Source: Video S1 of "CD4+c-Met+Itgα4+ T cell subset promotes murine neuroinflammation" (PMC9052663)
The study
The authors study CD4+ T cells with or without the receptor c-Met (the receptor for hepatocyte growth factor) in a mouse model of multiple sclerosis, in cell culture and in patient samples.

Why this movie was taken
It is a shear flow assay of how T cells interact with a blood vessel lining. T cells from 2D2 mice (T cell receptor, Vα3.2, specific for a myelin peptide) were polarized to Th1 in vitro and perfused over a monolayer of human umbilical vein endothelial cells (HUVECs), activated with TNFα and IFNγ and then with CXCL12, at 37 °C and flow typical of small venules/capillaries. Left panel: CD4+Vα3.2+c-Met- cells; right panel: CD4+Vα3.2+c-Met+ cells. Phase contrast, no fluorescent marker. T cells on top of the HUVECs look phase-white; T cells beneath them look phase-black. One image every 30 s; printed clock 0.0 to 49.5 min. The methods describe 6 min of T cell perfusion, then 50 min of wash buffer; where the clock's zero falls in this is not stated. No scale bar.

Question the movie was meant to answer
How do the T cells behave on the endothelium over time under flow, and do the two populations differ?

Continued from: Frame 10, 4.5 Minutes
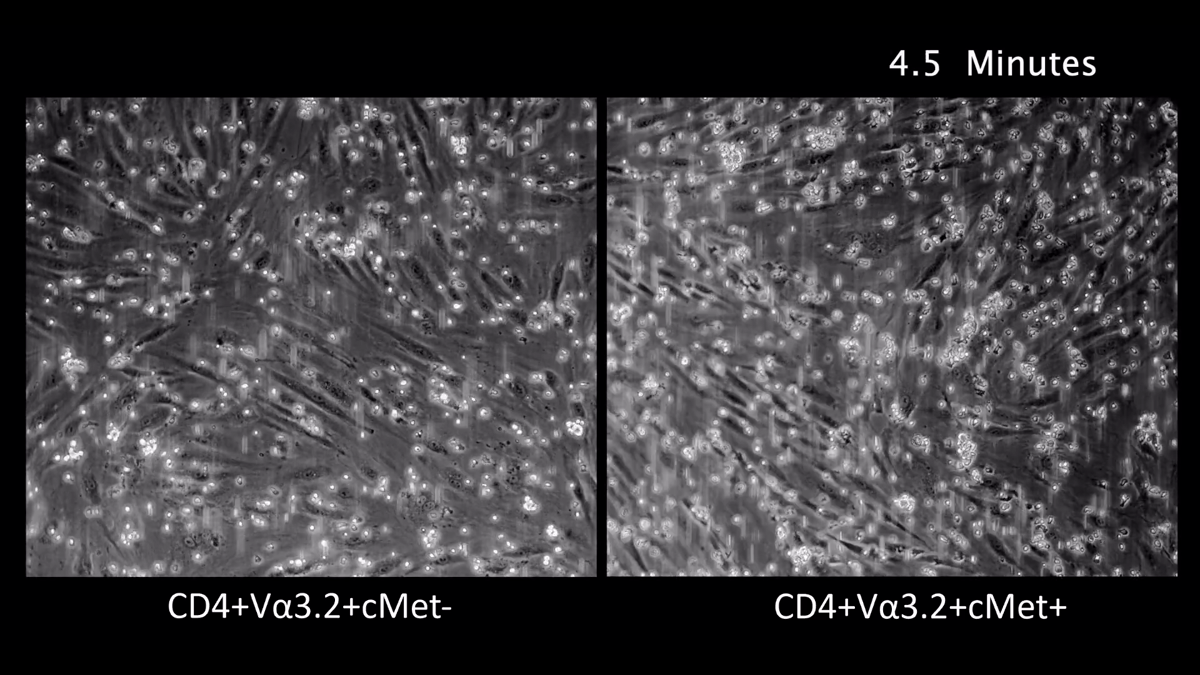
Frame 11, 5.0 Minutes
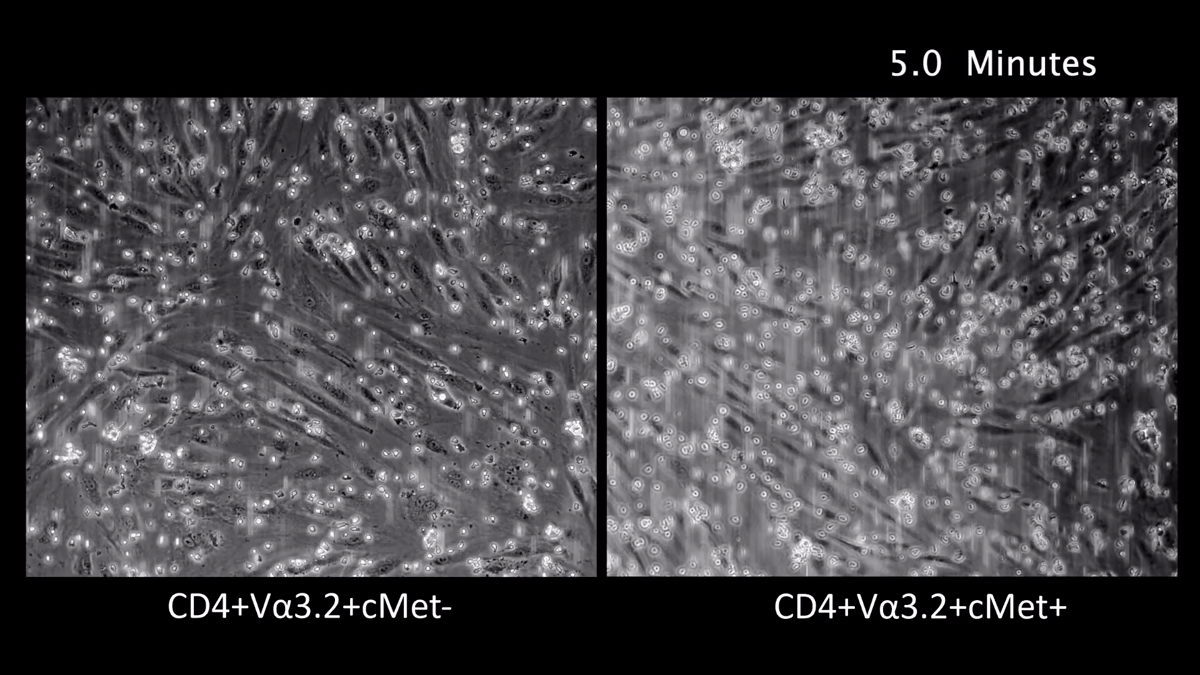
A c-Met- T cell is completing its passage under the endothelium: the cell that had a white cap and a dark extension 30 s ago is now almost all black, with only a small white remnant. Several other black, irregular bodies lie along endothelial edges in that field, one of them in place since the last frame. So crossing probably begins while cells are still being delivered.

T cell aggregates are meanwhile remodelled by shear even after lodging. On the c-Met+ side, one many-celled clump has almost gone within 30 s, leaving a few separate cells at its site, while a smaller group beside it has become a compact mass. Several other clusters hold their places. The remnants fit a few endothelium-bound cells surviving as flow strips neighbours held mainly by other T cells. The growing group probably caught a passing aggregate; direct transfer is less likely because it lies across the flow from the lost clump.

Many single c-Met+ cells now fill the spaces between clusters, and dense streaking shows heavy delivery, so some may be only briefly tethered. Their ring-and-slit look comes with a blurred endothelium, so it is not evidence of spreading, and that blur also hides dark bodies. The main c-Met- clusters stay anchored, with single cells still turning over around them.

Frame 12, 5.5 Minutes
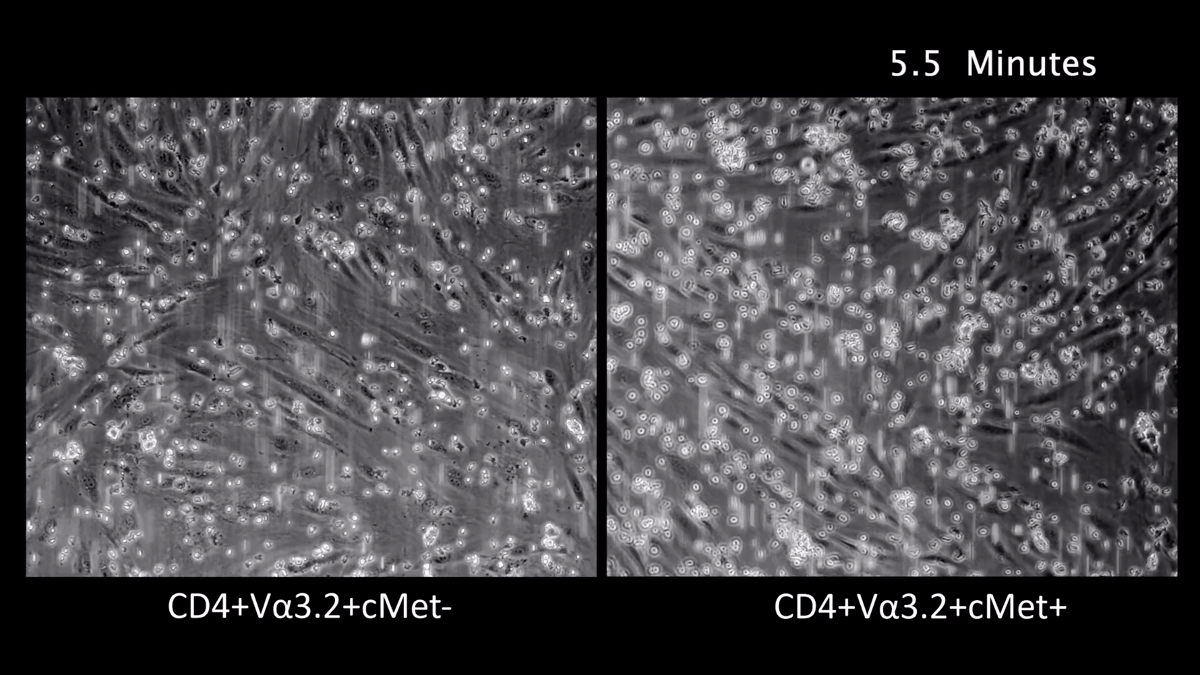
The followed c-Met- T cell is now wholly phase-black, so it has gone from white to black in about 1.5 min through a dark tip that grew while its white cap shrank. That sequence is what transmigration should look like in this assay, although phase contrast shows depth only indirectly. Other c-Met- cells near the central cluster stay black in place.

T cell clusters on the c-Met+ side are still growing around anchored cells, and this now happens at several separate places within one interval. Two neighbouring groups in the middle of that field have filled out, a loose group nearby has become a dense knot, and a small new clump has lodged among the upper clusters. Arriving aggregates probably supply much of this, since blurred groups and streaks are still carried past. Established upper clumps hold their places, while another group has lost its blurred mass and kept only a few cells, again suggesting that weakly held neighbours are shed.

A large, haloed sphere near the upper clusters is new; it could be a rounded, detached endothelial cell or a large T cell blast, and is not evidence of migration.

c-Met- cells keep their central cluster and several smaller groups, with streaks showing continued delivery. Blurred focus on the c-Met+ side prevents a matching search for crossing there.

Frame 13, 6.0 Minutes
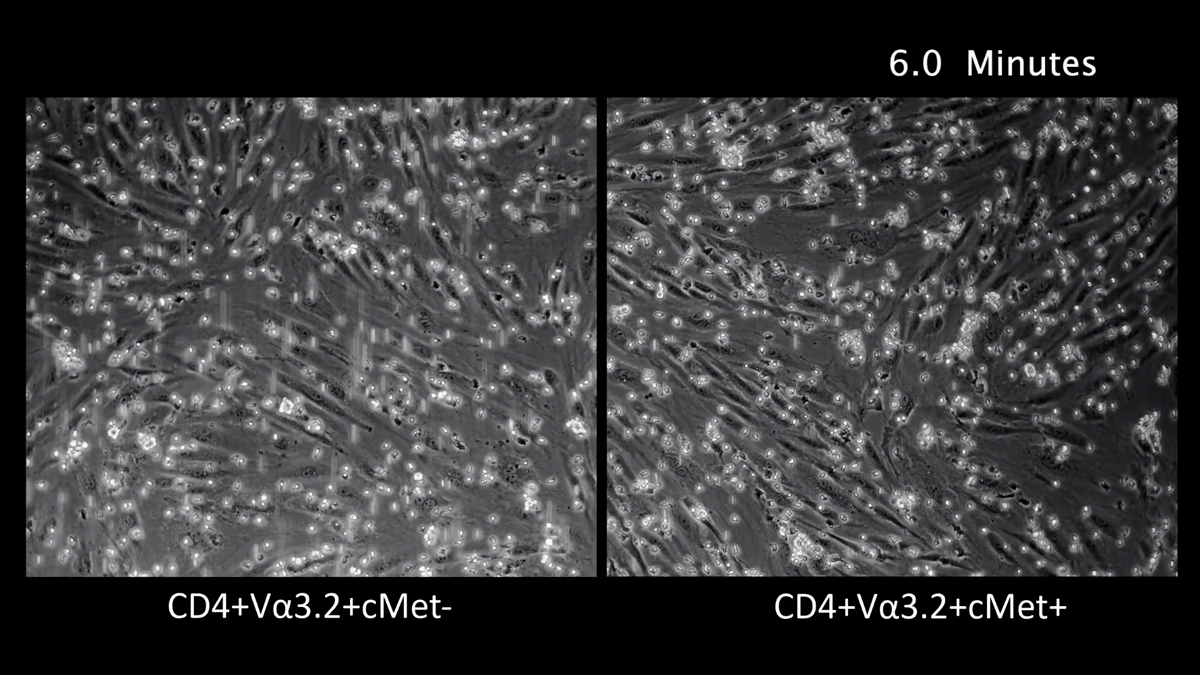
Delivery to the c-Met+ monolayer is dropping, leaving mainly T cells that have built attachments strong enough to resist shear. Streaks there are now few and short, and some single cells have gone from between clusters, whereas the main clusters largely hold their places; the number of attached cells barely falls. This is near the planned 6 min end of perfusion, so wash buffer may be arriving, although slower flow would also shorten streaks. c-Met- cells are still being carried past in long streaks, so the two sides may not be in step and retention cannot yet be compared.

Sharper focus now shows many retained c-Met+ cells as oblong or angular, supporting spreading or polarization. Several irregular, phase-black bodies lie along endothelial edges, probably cells that slipped beneath the endothelium during delivery; some were already black 2 min ago and were only hidden by focus since. c-Met- cells that turned black in the last minute or so also stay black in place. A few small, round, unchanging black dots are more likely debris or dead cells.

A small smooth gap is now clear beside a slender c-Met+ endothelial cell, so the monolayer is not perfectly closed there.

The large haloed sphere has gone, so its attachment was transient.

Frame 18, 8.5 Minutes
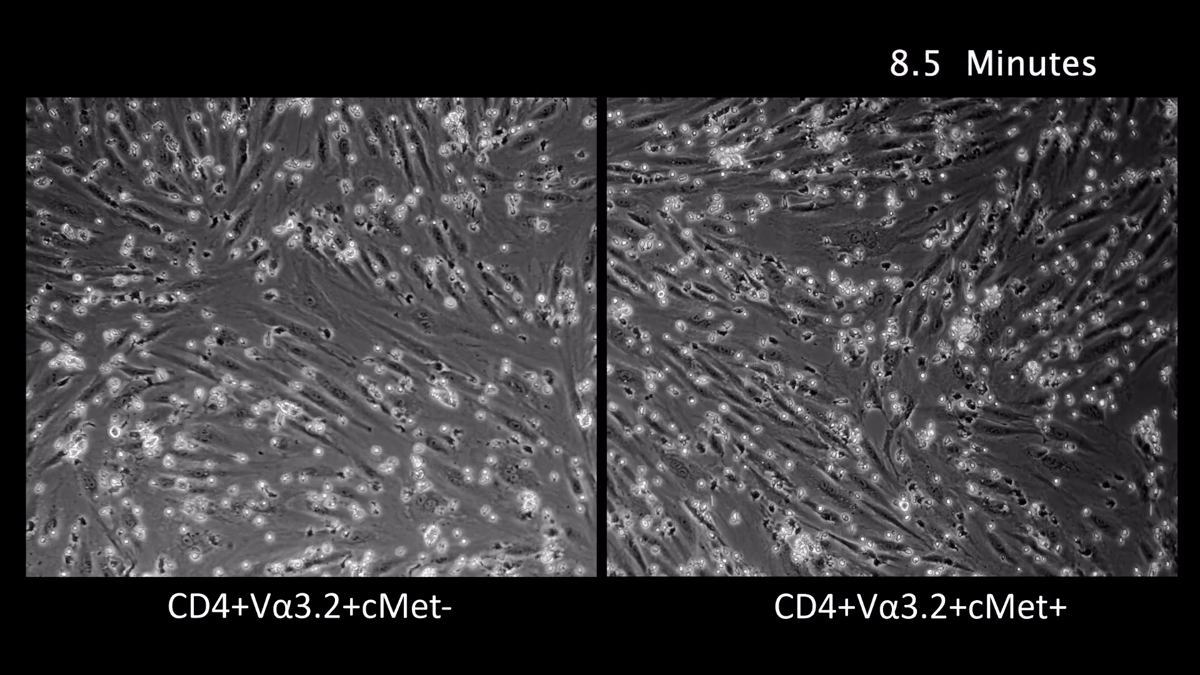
Delivery has ended on both sides, so the assay has moved from capturing T cells to testing what the arrested ones do. The last c-Met- streaks fade within about a minute, c-Met+ cells show almost none, and later frames have only a rare passing cell. The c-Met- side therefore lagged only briefly, and clock zero probably lies near the start of perfusion. In each 30 s step more than four in five attached cells now hold their places, against little more than half during delivery, with modest loss.

Retained T cells now change shape and cross. Round, phase-white cells become lobed or irregular, including in the central c-Met- cluster, and dark, jagged bodies multiply gradually along endothelial edges in both populations. On the c-Met+ side, one cell in a small upper group is white at 7.5 min and black at 8.0, and is still black at 8.5. Because this happens in place and with little focus change, cells slipping beneath the endothelium explain it best. Actin-driven protrusion behind integrin adhesion is the likely engine. Phase contrast reports depth only indirectly, and different starting numbers still prevent comparing the populations.

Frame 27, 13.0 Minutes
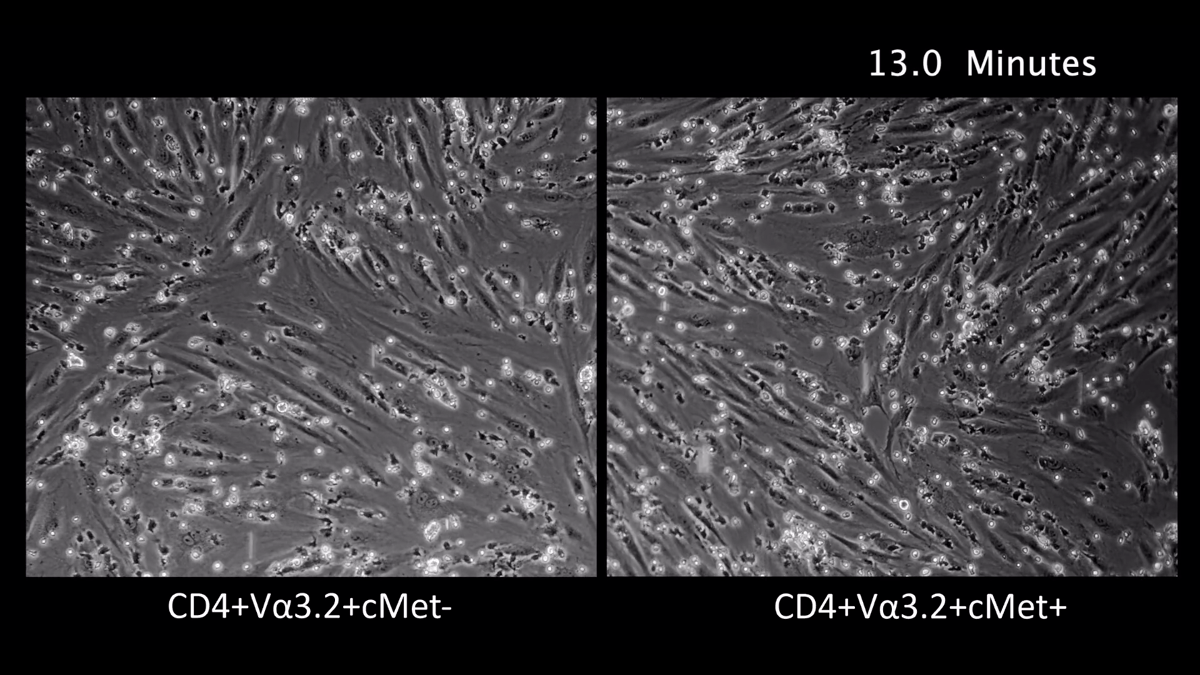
T cells are now crossing the endothelium in substantial numbers, in both populations. Phase-black, irregular bodies build up steadily while phase-white signal falls, and single cells can be followed through the change. The uppermost of a small stack of c-Met+ cells begins to darken at its far edge by 11.5 min and is black by 12.5, while its neighbours stay white. In a c-Met- group of three, one cell is white at 11.0 min and mostly black at 12.0. The passage thus takes about a minute or two and is decided cell by cell, even among touching neighbours. Underneath, actin-rich protrusions probably push through as LFA-1 grips ICAM-1.

On the c-Met+ side, the central knot is compact at first, then loosens over a minute or two and breaks into smaller groups with dark cells among and around them. With few cells carried past, spreading, short-range crawling and crossing explain this better than shear stripping alone, though some cells may have detached. The c-Met- central cluster likewise becomes a mixture of white and dark cells. Many dark cells line up along slender endothelial cells, probably at or under junctions, while some broad endothelial areas stay sparse.

Dark cells look more numerous on the c-Met+ side, but so were the attached cells, so faster crossing is unproven.

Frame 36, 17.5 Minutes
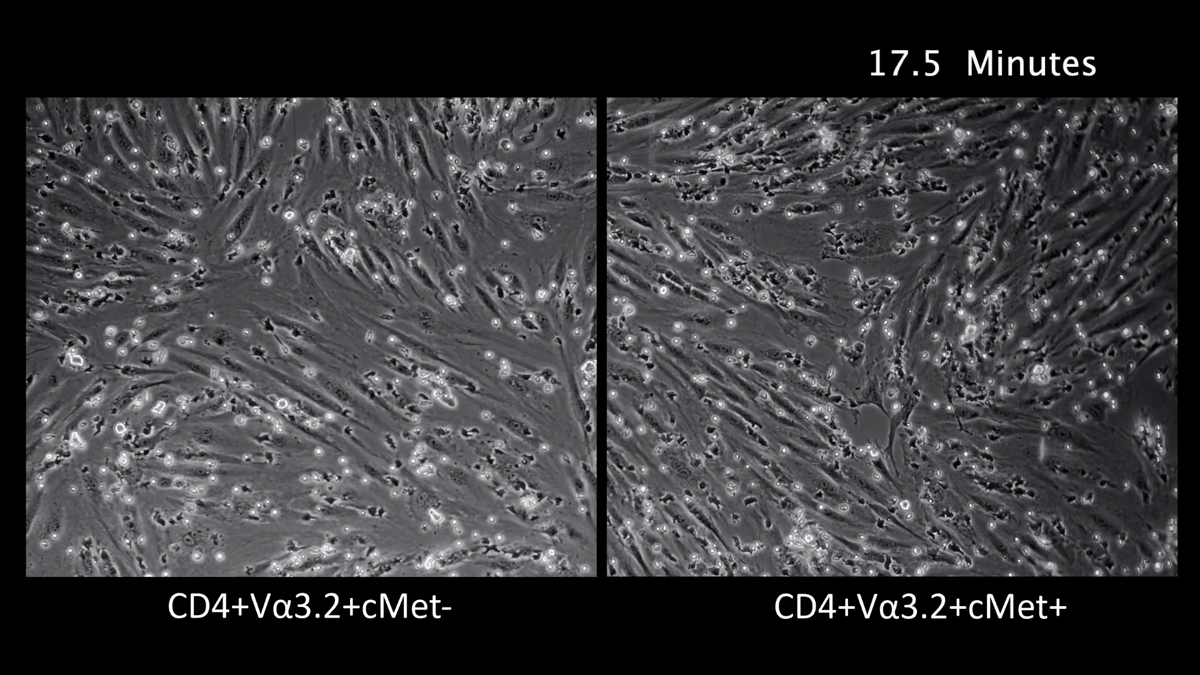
T cells in both populations are now moving about beneath the endothelium after turning phase-black. The clearest case is a broad endothelial cell on the c-Met+ side: dark T cells start mostly at one edge of its granular centre, then gather step by step until they rim it. A second dark group builds around the nuclei of a neighbouring endothelial cell, and c-Met- cells form similar dark clusters. Actin-driven crawling in the space under these cells, perhaps guided by local adhesion or room, would explain this; in another study, T cells under endothelium crept through gaps between focal adhesions, with paths also shaped by endothelial nuclei [PMC5810271].

Darkening is not always final. One c-Met+ cell that was dark at 13.0 min turns white again 30 s later, shifts about one cell diameter across the endothelium, and darkens again by 15.5 min, perhaps a failed first entry followed by a second.

Phase-white clusters thin at the same time, most visibly the c-Met+ central knot, while passing cells stay rare, favouring crossing over wholesale detachment.

The smooth gap beside a c-Met+ endothelial cell more than doubles in area, probably through endothelial contraction or strained junctions. T cells do not pour into it, so it is not the main crossing route. Many round cells remain in both populations, and unequal starting numbers still prevent comparing rates.

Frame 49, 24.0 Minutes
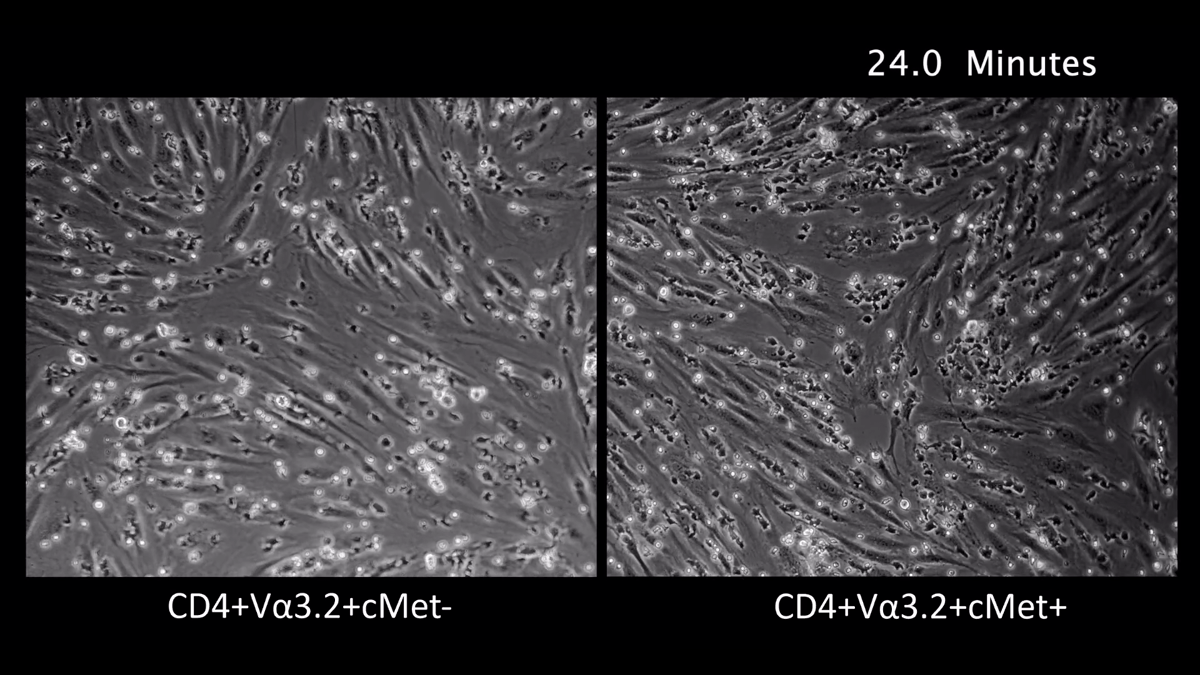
Beneath the endothelium, T cells are now mainly moving and regrouping, while the phase-white pool above shrinks only slowly. On the c-Met+ side, the former central knot has given way to a broad patch of dark cells with a few round cells over it, and the group around the nearby endothelial cell body has packed into a compact ring. The earlier rim around the broad endothelial cell is looser, with more cells at one end, so these gatherings are not fixed. Actin-driven crawling in a confined space would explain this; local adhesion or room probably sets where cells pause.

c-Met- cells do the same: one dark cell stays stretched into a rod for several minutes, then shortens, and neighbours shift and change outline. Many others remain phase-white, some in persistent clumps, and softer focus late on that side hides dark cells, so I would not read it as cells returning to the surface.

The c-Met+ endothelial gap widens by roughly a third up to about 21 min and then nearly levels off with a rounder edge, so contraction there is slowing and does not imply progressive monolayer failure.

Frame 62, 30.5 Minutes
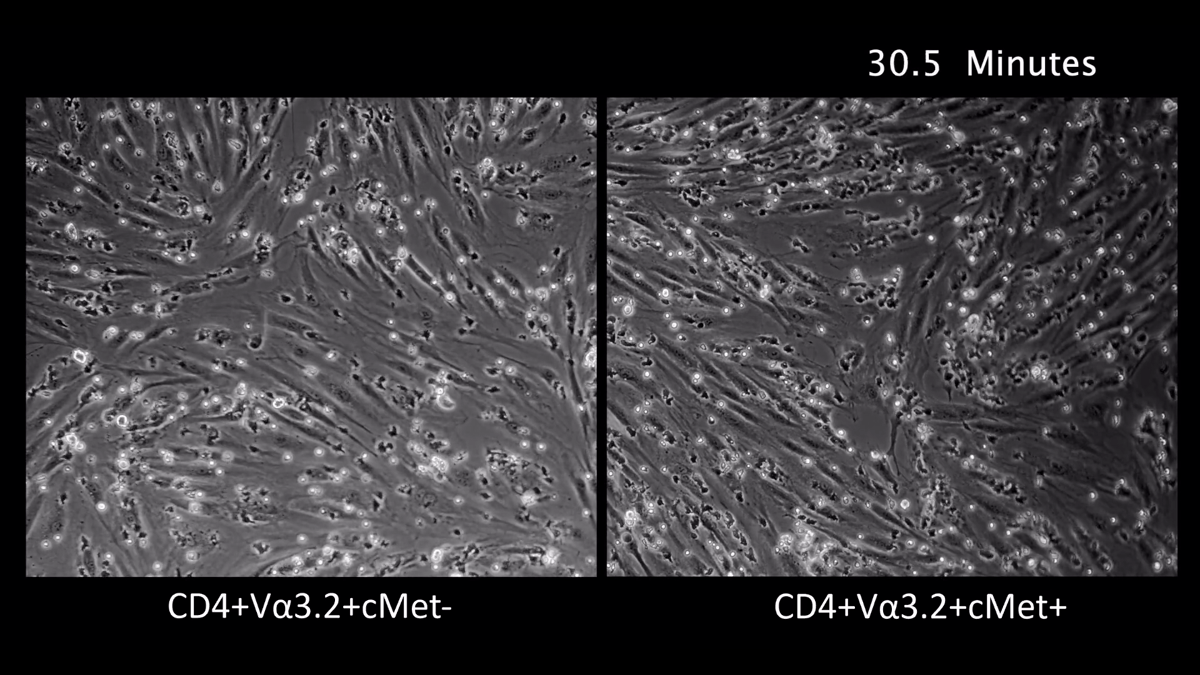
T cells beneath the endothelium keep regrouping, and crossing from the phase-white pool now appears slow. c-Met- cells show the regrouping best: dark cells in a loose group draw in around an endothelial cell body, and a neighbouring group rounds up. Toward the lower right, more dark cells gather around another cell body. On the c-Met+ side, the compact ring loosens into a one-sided group and the rim around the broad endothelial cell thins further. Actin-driven crawling probably continues, with the thicker perinuclear region offering room or adhesion that makes cells pause.

Some losses of phase-white cells are not crossing: one large bright c-Met- body slides along the flow axis away from a clump by two to three cell diameters in 30 s and is gone 30 s later, leaving a flatter cell behind, so shear stripped it away. Others remain round after about 30 min, so arrest does not ensure prompt crossing.

The c-Met+ endothelial gap widens by about a fifth. The monolayer otherwise holds, and migration rates still cannot be compared by eye.

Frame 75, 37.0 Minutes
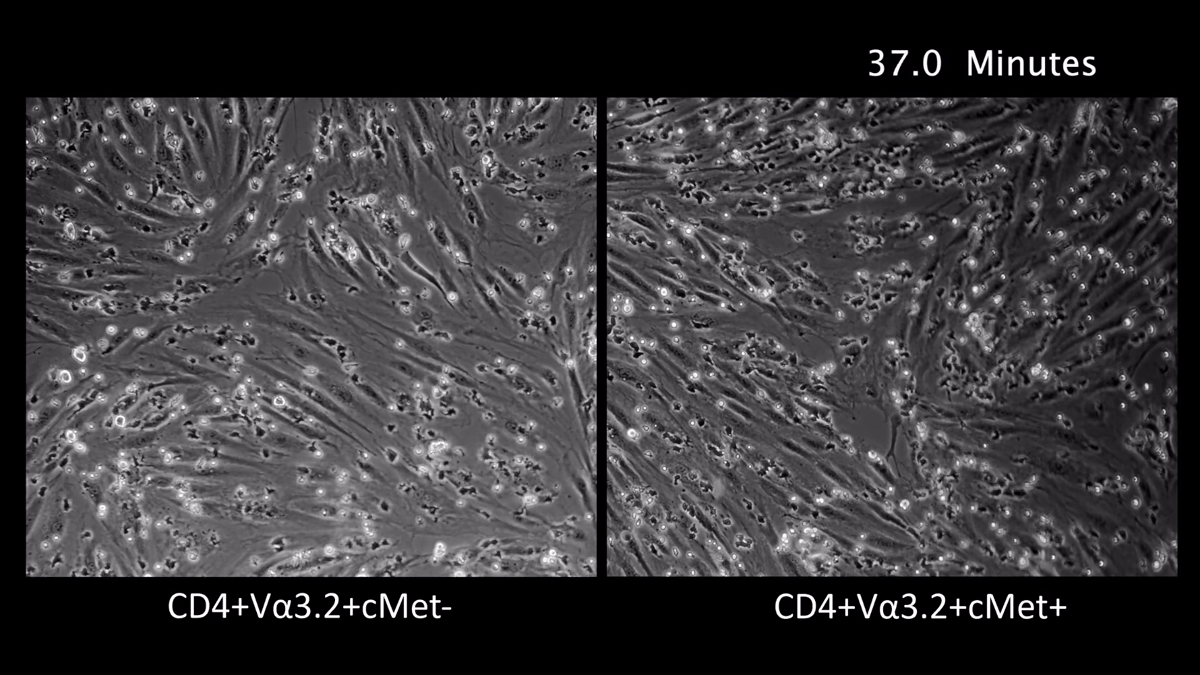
T cells in both populations are still migrating beneath the endothelium, with little sign of a new wave of crossing. On the c-Met+ side, dark cells strung in rows over the broad endothelial cell draw together within a few minutes into a compact group near its centre, so the thinning there was a passing phase. The neighbouring group briefly rounds up, then loosens, and the large dark patch left by the former knot keeps changing outline. Such opposite moves side by side fit individual crawling, probably driven by actin and local adhesion, better than one shared cue or drift with flow.

Above the monolayer, the c-Met+ bright clumps and many round single cells persist, so a fraction adheres firmly without crossing. A c-Met- clump has dwindled; detachment, flattening or crossing could explain that.

The c-Met+ endothelial gap keeps a distinct edge but barely enlarges. The c-Met- monolayer now opens smooth gaps too, one beneath the central cluster with a thin, curved rim and a smaller one toward its lower edge, so this retraction is not special to the c-Met+ side. T cells gather elsewhere. Both populations show the same behaviours; unequal numbers still hide any rate difference.

